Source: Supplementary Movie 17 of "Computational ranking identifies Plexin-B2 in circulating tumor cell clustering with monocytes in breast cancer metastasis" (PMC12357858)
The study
The authors ask whether the transmembrane protein Plexin-B2 (gene PLXNB2) and its semaphorin ligands, including SEMA4C, have any role in how breast tumour cells associate with each other and with blood cells. They use human and mouse cell lines, patient samples and mice.

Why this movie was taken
It is one of four conditions in a clustering assay, combining control or PLXNB2-knockout MDA-MB-231 cells (human triple-negative breast cancer) with control or SEMA4C siRNA. This one is knockout cells with control siRNA. Cells are dispersed to single cells and plated without immune cells in wells coated with PolyHema (20,000 per well in the standard protocol), then imaged in an IncuCyte. Green is fluorescence of the tumour cells, probably the eGFP of their luciferase-eGFP label (the movie's legend does not say); it marks cells, not a signalling activity. Single panel, field 1.70 x 1.27 mm, scale bar 300 µm. No clock is printed and the frame interval is not given; the file has 9 frames.

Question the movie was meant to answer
How do the number, size and arrangement of cell groups behave over time in suspended cells lacking Plexin-B2 but given control siRNA?

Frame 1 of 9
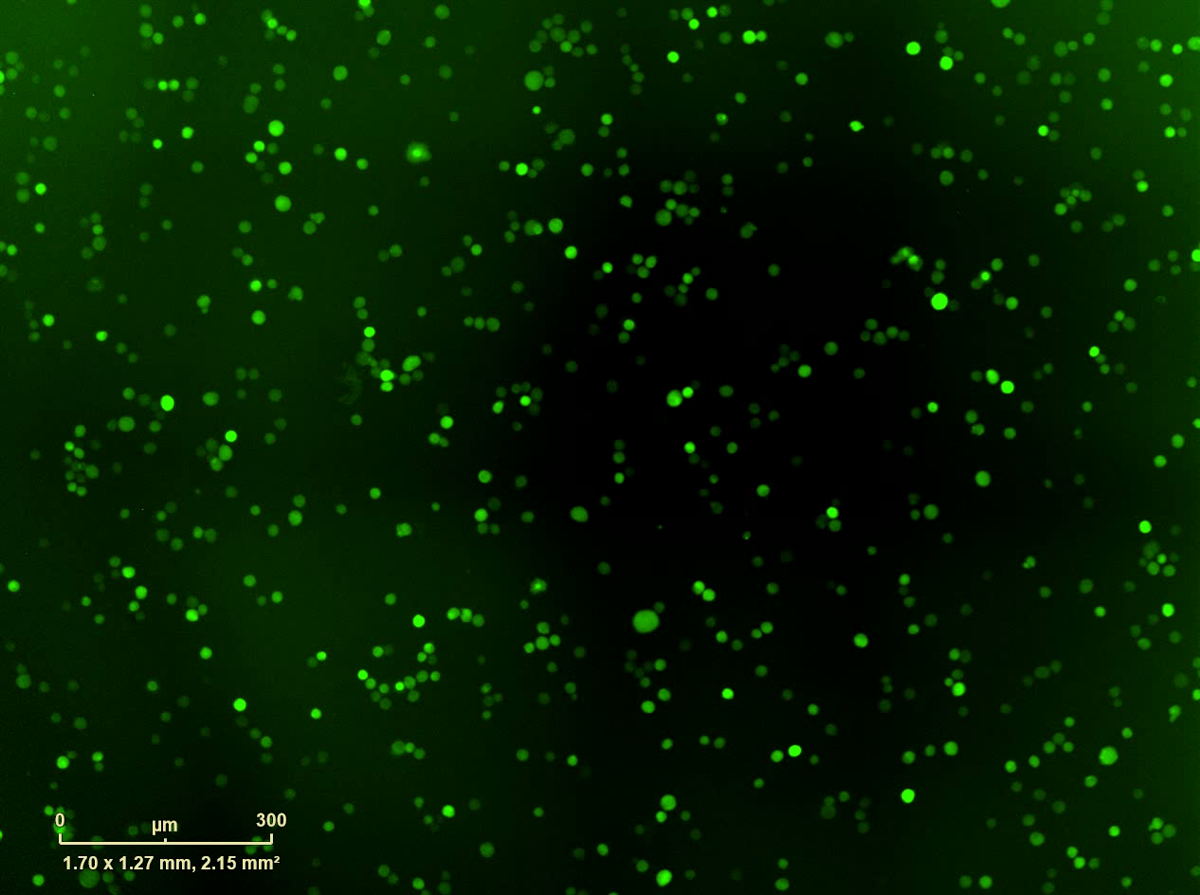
These MDA-MB-231 breast cancer cells have lost their substrate: PolyHema stops integrins from gripping the well floor, so the cells stay round, and the contacts open to them are mainly with one another. In other work this mesenchymal-like line makes little E-cadherin, so its clustering in suspension has to lean on other surface proteins. Plexin-B2, a transmembrane receptor, and SEMA4C, a membrane-bound ligand, could act between touching cells, either as a direct bridge or by signalling to the cytoskeleton and adhesion molecules. Here the cells lack Plexin-B2, while the control siRNA should leave SEMA4C in place, so the movie tests how far they can gather without the receptor.

At the start the population is well dispersed. Several hundred round cells, mostly about 15 µm across, lie singly or in pairs, short chains and loose patches. Neighbours in these groups keep their separate circular outlines, so they have not compacted; many may simply have settled side by side, and touching does not yet show adhesion. A few much larger cells, one nearly 40 µm wide, are probably polyploid giants, though a tight, unresolved clump is possible. The uneven brightness probably reflects different amounts of eGFP per cell, and says nothing about semaphorin signalling.

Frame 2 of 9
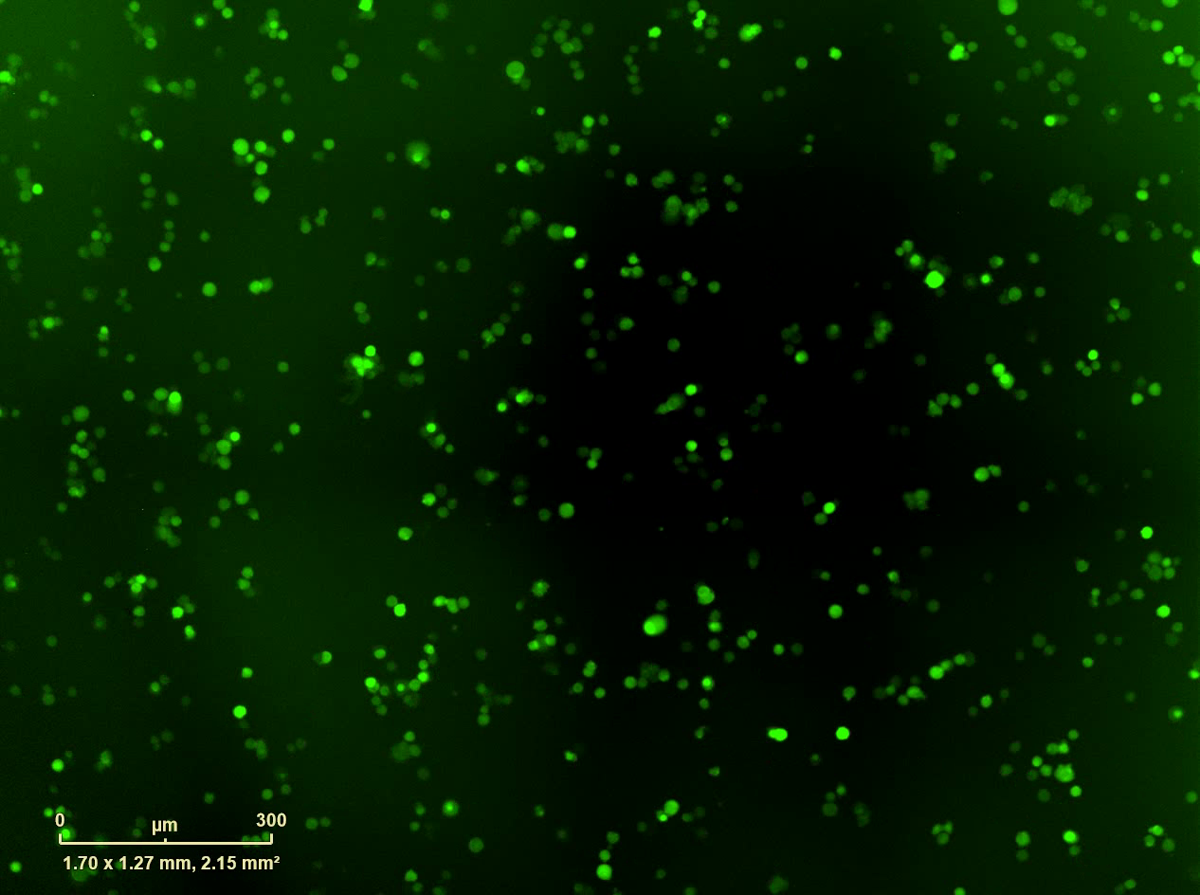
The Plexin-B2-deficient cells are starting to gather, so the receptor is not strictly needed for first contacts. Fewer cells now lie alone, and more sit in pairs, short chains and groups of roughly three to ten. Several loose patches appear to have drawn in: in the upper right, a scattered handful of cells and a short row have become compact knots whose outlines overlap. That tightening fits adhesion better than chance settling, although stacked cells would look similar in this flat view.

Cells on this non-adhesive floor probably meet through drift and small surface movements, then hold on through other molecules. CD44 is one candidate, since it supports clustering of these cells in other work. Some cells have lost their smooth round edge and look lobed or slightly elongated, perhaps from blebbing or short protrusions that probe neighbours. The groups remain small and widely separated, and without the control condition, the effect of losing Plexin-B2 cannot be judged.

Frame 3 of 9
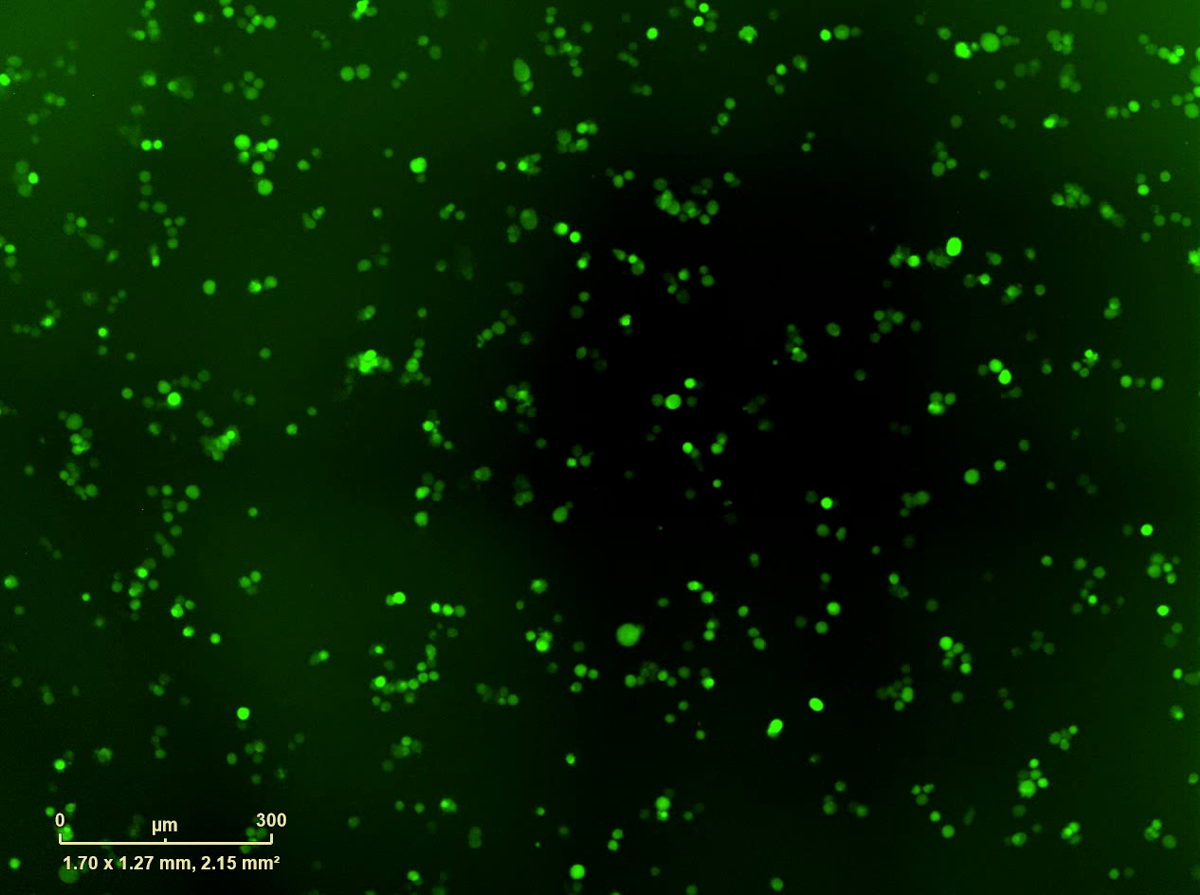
The knockout cells are regrouping more than building larger clusters, as if their contacts form easily but do not all hold. Some cells gather: in the lower right, a short chain seems to have folded into a knot of about six, and a loose handful right of centre has drawn together. Yet a nearby compact knot has opened into separate round cells, and the upper-right group that seemed to tighten has partly loosened, so my earlier reading of firm adhesion was too strong there; stacked cells may have contributed.

Most groups still hold fewer than about ten cells. Their round outlines are a poor gauge of adhesion: in the matching control movie, cells with Plexin-B2 have joined sheets of tens of cells by the third frame and look equally round. Drift and mild fluid motion could both bring neighbours together and separate them. What the knockout cells lack beside that control is growth of the groups, from fewer captures, weaker holding or both. The largest cell now appears as one smooth sphere about 35 µm wide, favouring a giant cell over a clump.

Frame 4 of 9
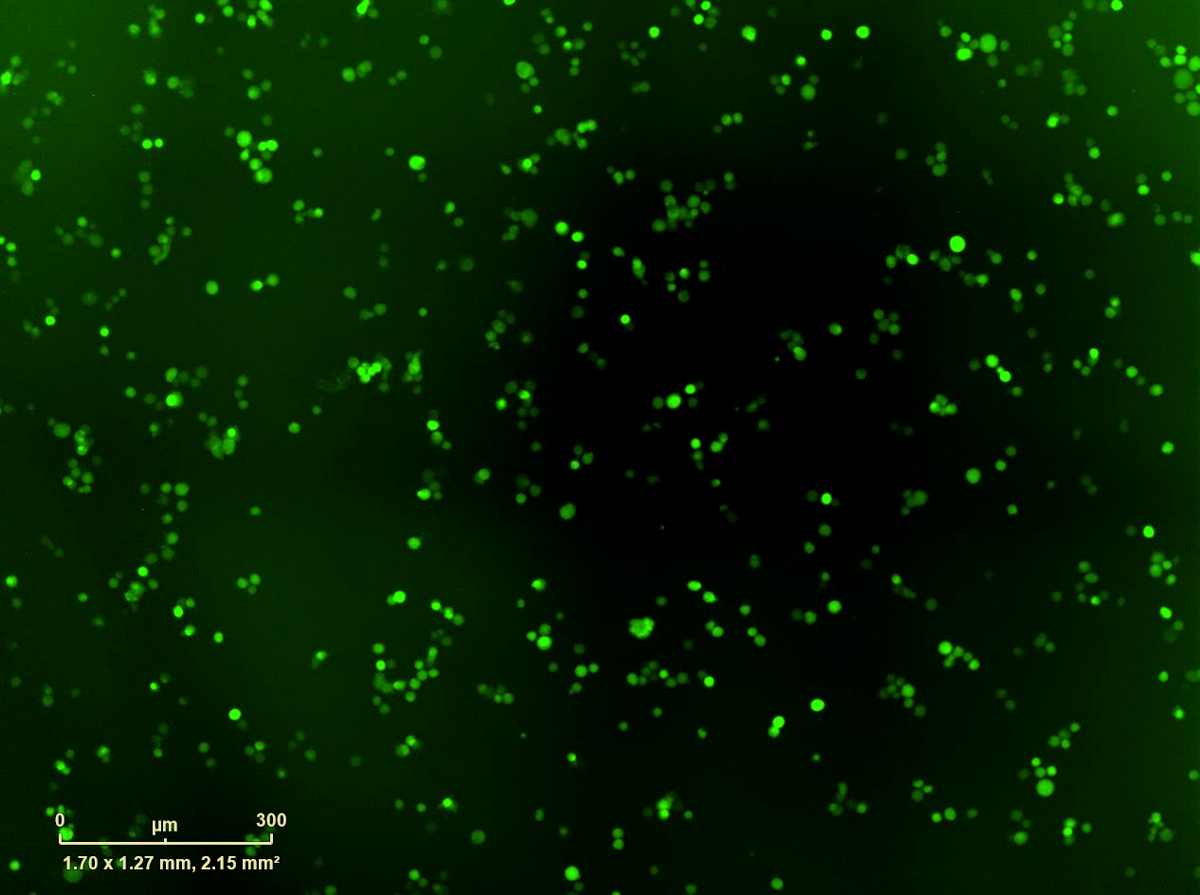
The knockout cells keep exchanging neighbours without a clear gain in cluster size, so contact without Plexin-B2 still looks reversible. An arc of cells at upper centre has gathered into a patch of about ten, and a similar group has assembled at the upper right edge. At upper left, a loose cluster of about eight is closing into a rosette, its two largest cells drawing from about 70 to 60 µm apart. Meanwhile the bright knot left of centre has opened into distinct spheres, and a compact foursome at lower right has strung out into a short chain. Even in the larger patches, cells keep their round outlines, so they pack without flattening against each other.

The giant cell has changed from a smooth sphere to a knobbly, lobed body. Blebbing is the likeliest cause, from cortical contraction during stress, death or an attempted division, but my preference for a single cell is now less secure, since a tight clump could look the same. Faint, feathery material beside the opened knot may be a dying cell's remains or a thinly spread cell that has found a grip.

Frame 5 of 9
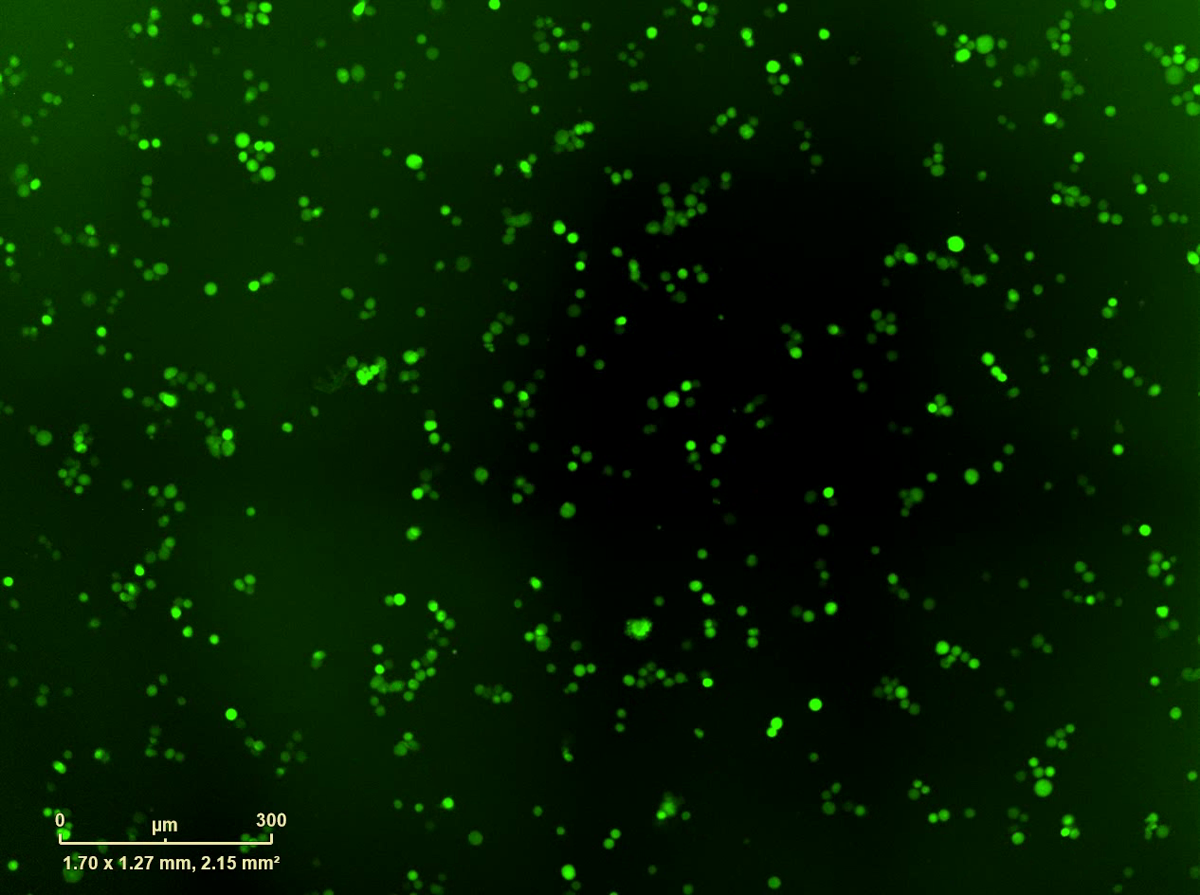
The knockout cells have mostly kept their neighbours over this interval, so the exchange I described has slowed, though the groups have not become clearly larger or more compact. The typical cell now shifts only about 3 µm between frames, compared with about 13 µm at the start. The patch of about ten at upper centre and the short chains below it persist almost unchanged. Contacts without Plexin-B2 can therefore last from one frame to the next, but cells resting side by side on the non-adhesive floor would also stay put if fluid motion had eased.

Local rearrangement continues in both directions. At upper left, a row of three has become a curved chain of about six, while a tight clump beside the bright left-of-centre knot has opened into separate round cells. Open chains do not by themselves prove weak contacts, since the control's large sheets also carry chains and gaps.

The giant body remains lobed, so a tight clump or a stressed giant cell are both still possible. The feathery material keeps its place beside the knot, suggesting that it is caught there or attached.

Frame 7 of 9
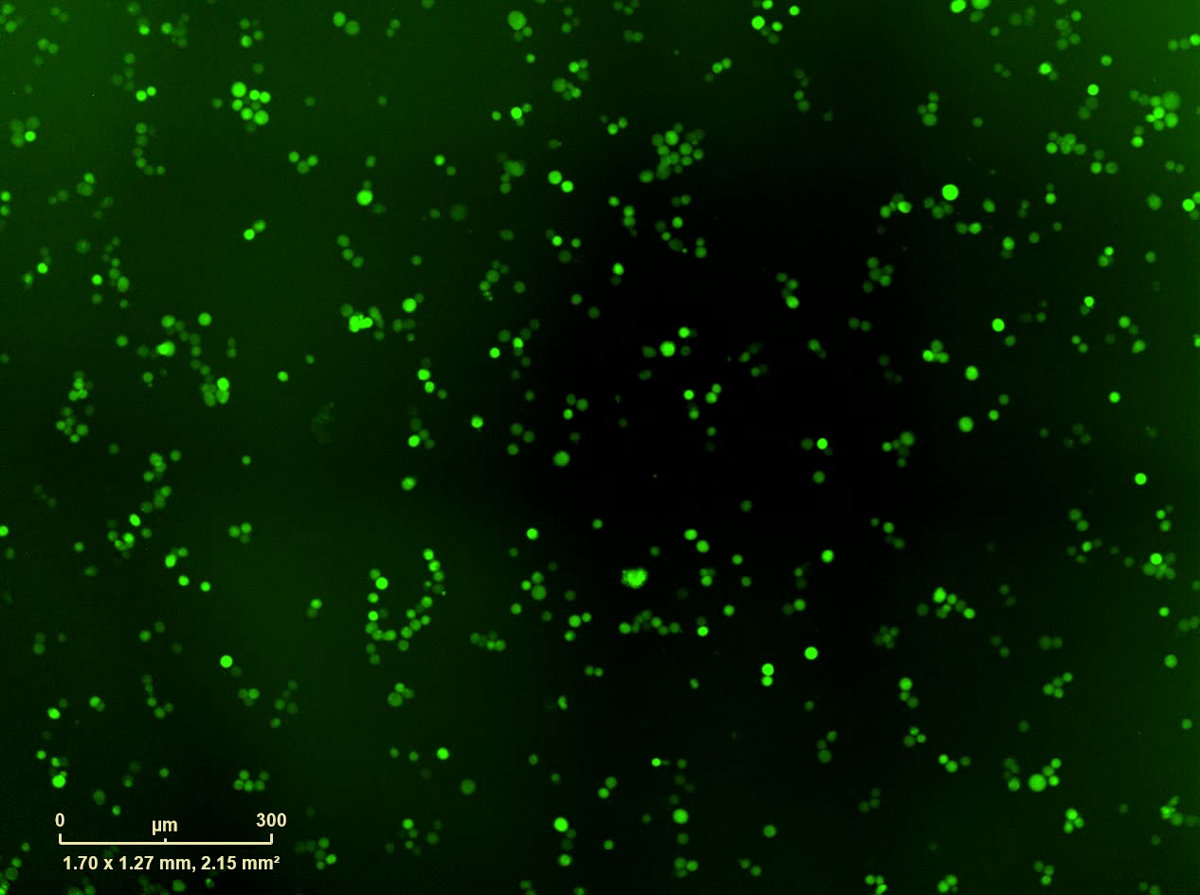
The knockout cells are now adding to one loose group by drift more than pulling groups together. At upper centre, a large cell with a small companion travelled about 120 µm in a single frame interval (frames 5 to 6) and lodged in the gap at the top of the patch, which now holds about fourteen cells. The cells already there barely moved, and the patch covers about the same area, so it looks rounder because it was filled in. The newcomers have stayed, which fits either weak adhesion without Plexin-B2 or simple trapping. Individual spheres stay distinct.

At upper left, the rosette of roughly eight cells has tightened only slightly, its two largest cells drawing from about 58 to 50 µm apart. The curved chain of six farther toward the edge is a different group and remains open, as does the arc at lower left of centre. Many cells remain single or paired.

The feathery material held its place through frame 6, then moved about 130 µm from the bright knot while the knot held together. It had been caught or only loosely attached; free debris from a dying cell is likelier than a spread cell. The field itself jumped about 70 µm in the same interval, so handling of the plate may have stirred the medium. The giant body stays knobbly, with no sign of separating into cells.

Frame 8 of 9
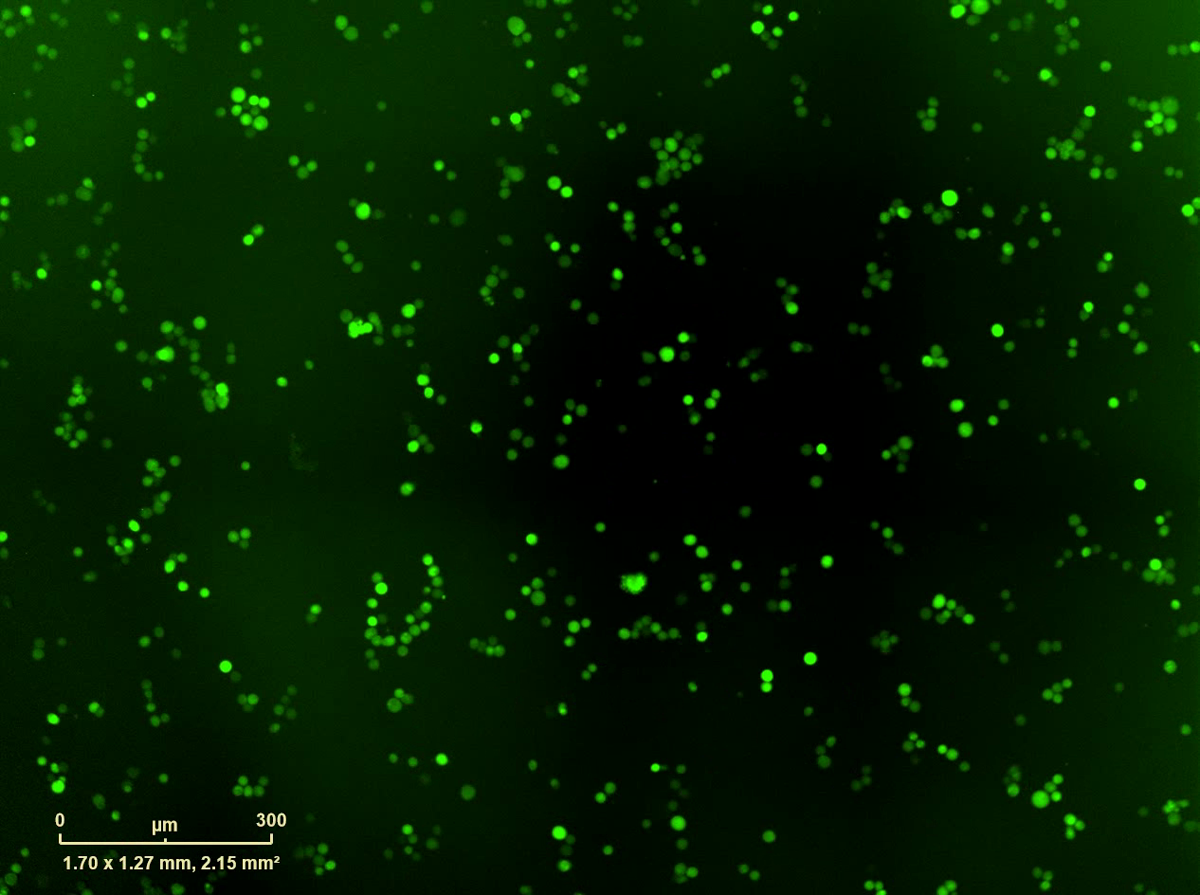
The Plexin-B2-deficient cells have largely kept the groups they had, so clustering has reached a near-plateau at small sizes. The typical cell now shifts only 1 to 2 µm relative to its neighbours. The filled-in patch at upper centre and the rosette at upper left both persist, although undisturbed cells resting together would persist too. The curved chain at upper left and the arc at lower left of centre are still open, so these contacts have not generated enough pull to round up every chain. In the control movie, cells with Plexin-B2 have by this stage mostly joined sheets of tens to more than a hundred.

A few single cells remain mobile: right of centre, one has moved about 40 µm towards a larger neighbour but stops short of contact. Drift or fluid motion probably carried it, since suspended cells have little to crawl on. The feathery material has drifted roughly 50 µm further while nearby cells held position, strengthening the case for loose debris.

The giant body's edge carries lobes much smaller than neighbouring cells, which favours a blebbing, perhaps dying, giant cell over a clump of ordinary cells.

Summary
These Plexin-B2-knockout MDA-MB-231 cells cannot grip the PolyHema floor, so they stay round and mostly have only one another to hold. No clock is given, so times are frame numbers; frame 9 repeats frame 8. In frame 1 they are mainly single cells, pairs, short chains and loose patches. By frames 2–3 more cells sit in groups, usually fewer than ten. Through frames 3–4 the traffic runs both ways: some knots form while others open into separate spheres, so contacts look reversible. Movement then dies down, from about 13 µm per cell in the first interval to 1–2 µm in the last. At upper left a rosette of about eight closes gradually, mostly by frame 5. At upper centre a patch gathered by frame 4 is filled in by frame 6, when a large drifting cell and its small companion lodge there, giving about fourteen cells. Both groups persist in frame 8, alongside an open arc, an open curved chain and many single cells. Drift probably brings cells together. Which molecules hold them is not shown; CD44, which supports aggregation of this line on the same kind of floor [PMC10692920], is only a candidate.

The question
Cells lacking Plexin-B2 still gather, but only into small groups. Cells with no neighbour within 20 µm (centre to centre) fall from about 63% to 49% between frames 1 and 3, and to about 42% by frame 8. Most groups stay below ten cells, the largest near fourteen, arranged as chains, an arc, a rosette and scattered singles, with no large mass. The companion movies behave differently. With Plexin-B2 and control siRNA, cells join sheets of tens to more than a hundred, and under 10% end isolated. With Plexin-B2 and SEMA4C siRNA, a field that began with fewer cells than this one still builds groups of about twenty, with about 19% isolated. Knockout plus SEMA4C siRNA resembles this movie. Losing Plexin-B2 therefore goes with a failure to build large groups, which starting density alone does not explain, while SEMA4C knockdown adds little visible effect to the knockout. This rests on one field per condition, unequal densities and an unknown interval, and adhesion strength is not measured. Round outlines do not reveal it, since control cells in sheets keep them too.

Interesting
An arc at lower left of centre is recognisable from frame 1 and still open in frame 8, while the upper-left rosette tightened, its two largest cells drawing from about 70 to 50 µm apart between frames 3 and 7. Contractile pull or adhesion may differ between groups, or the arc cells may simply rest there. In human stem cells Plexin-B2 affects both actomyosin contractility and cell–cell adhesion [PMC8517024], so either could be altered here. Confidence is low to moderate. Gentle shaking, blebbistatin and myosin staining would help separate these.

The giant body is smooth in frames 1 and 3 but lobed from frame 4 through frame 8. The change is clear. A blebbing, possibly dying polyploid cell is my moderate-confidence reading; a clump is less likely. DNA and membrane dyes with a live caspase reporter would test it.

The feathery material, already present in frame 1, stayed beside the bright knot through frame 6, moved about 130 µm by frame 7 and about 50 µm more by frame 8, while nearby cells kept their positions. Its release coincides with a jump of the whole field, so plate handling may have stirred the medium. It is probably debris carried by flow too weak to move settled cells, so persistence of groups need not mean adhesion. Confidence is moderate. Inert cell-sized and small beads, imaged at short intervals, would measure passive transport.

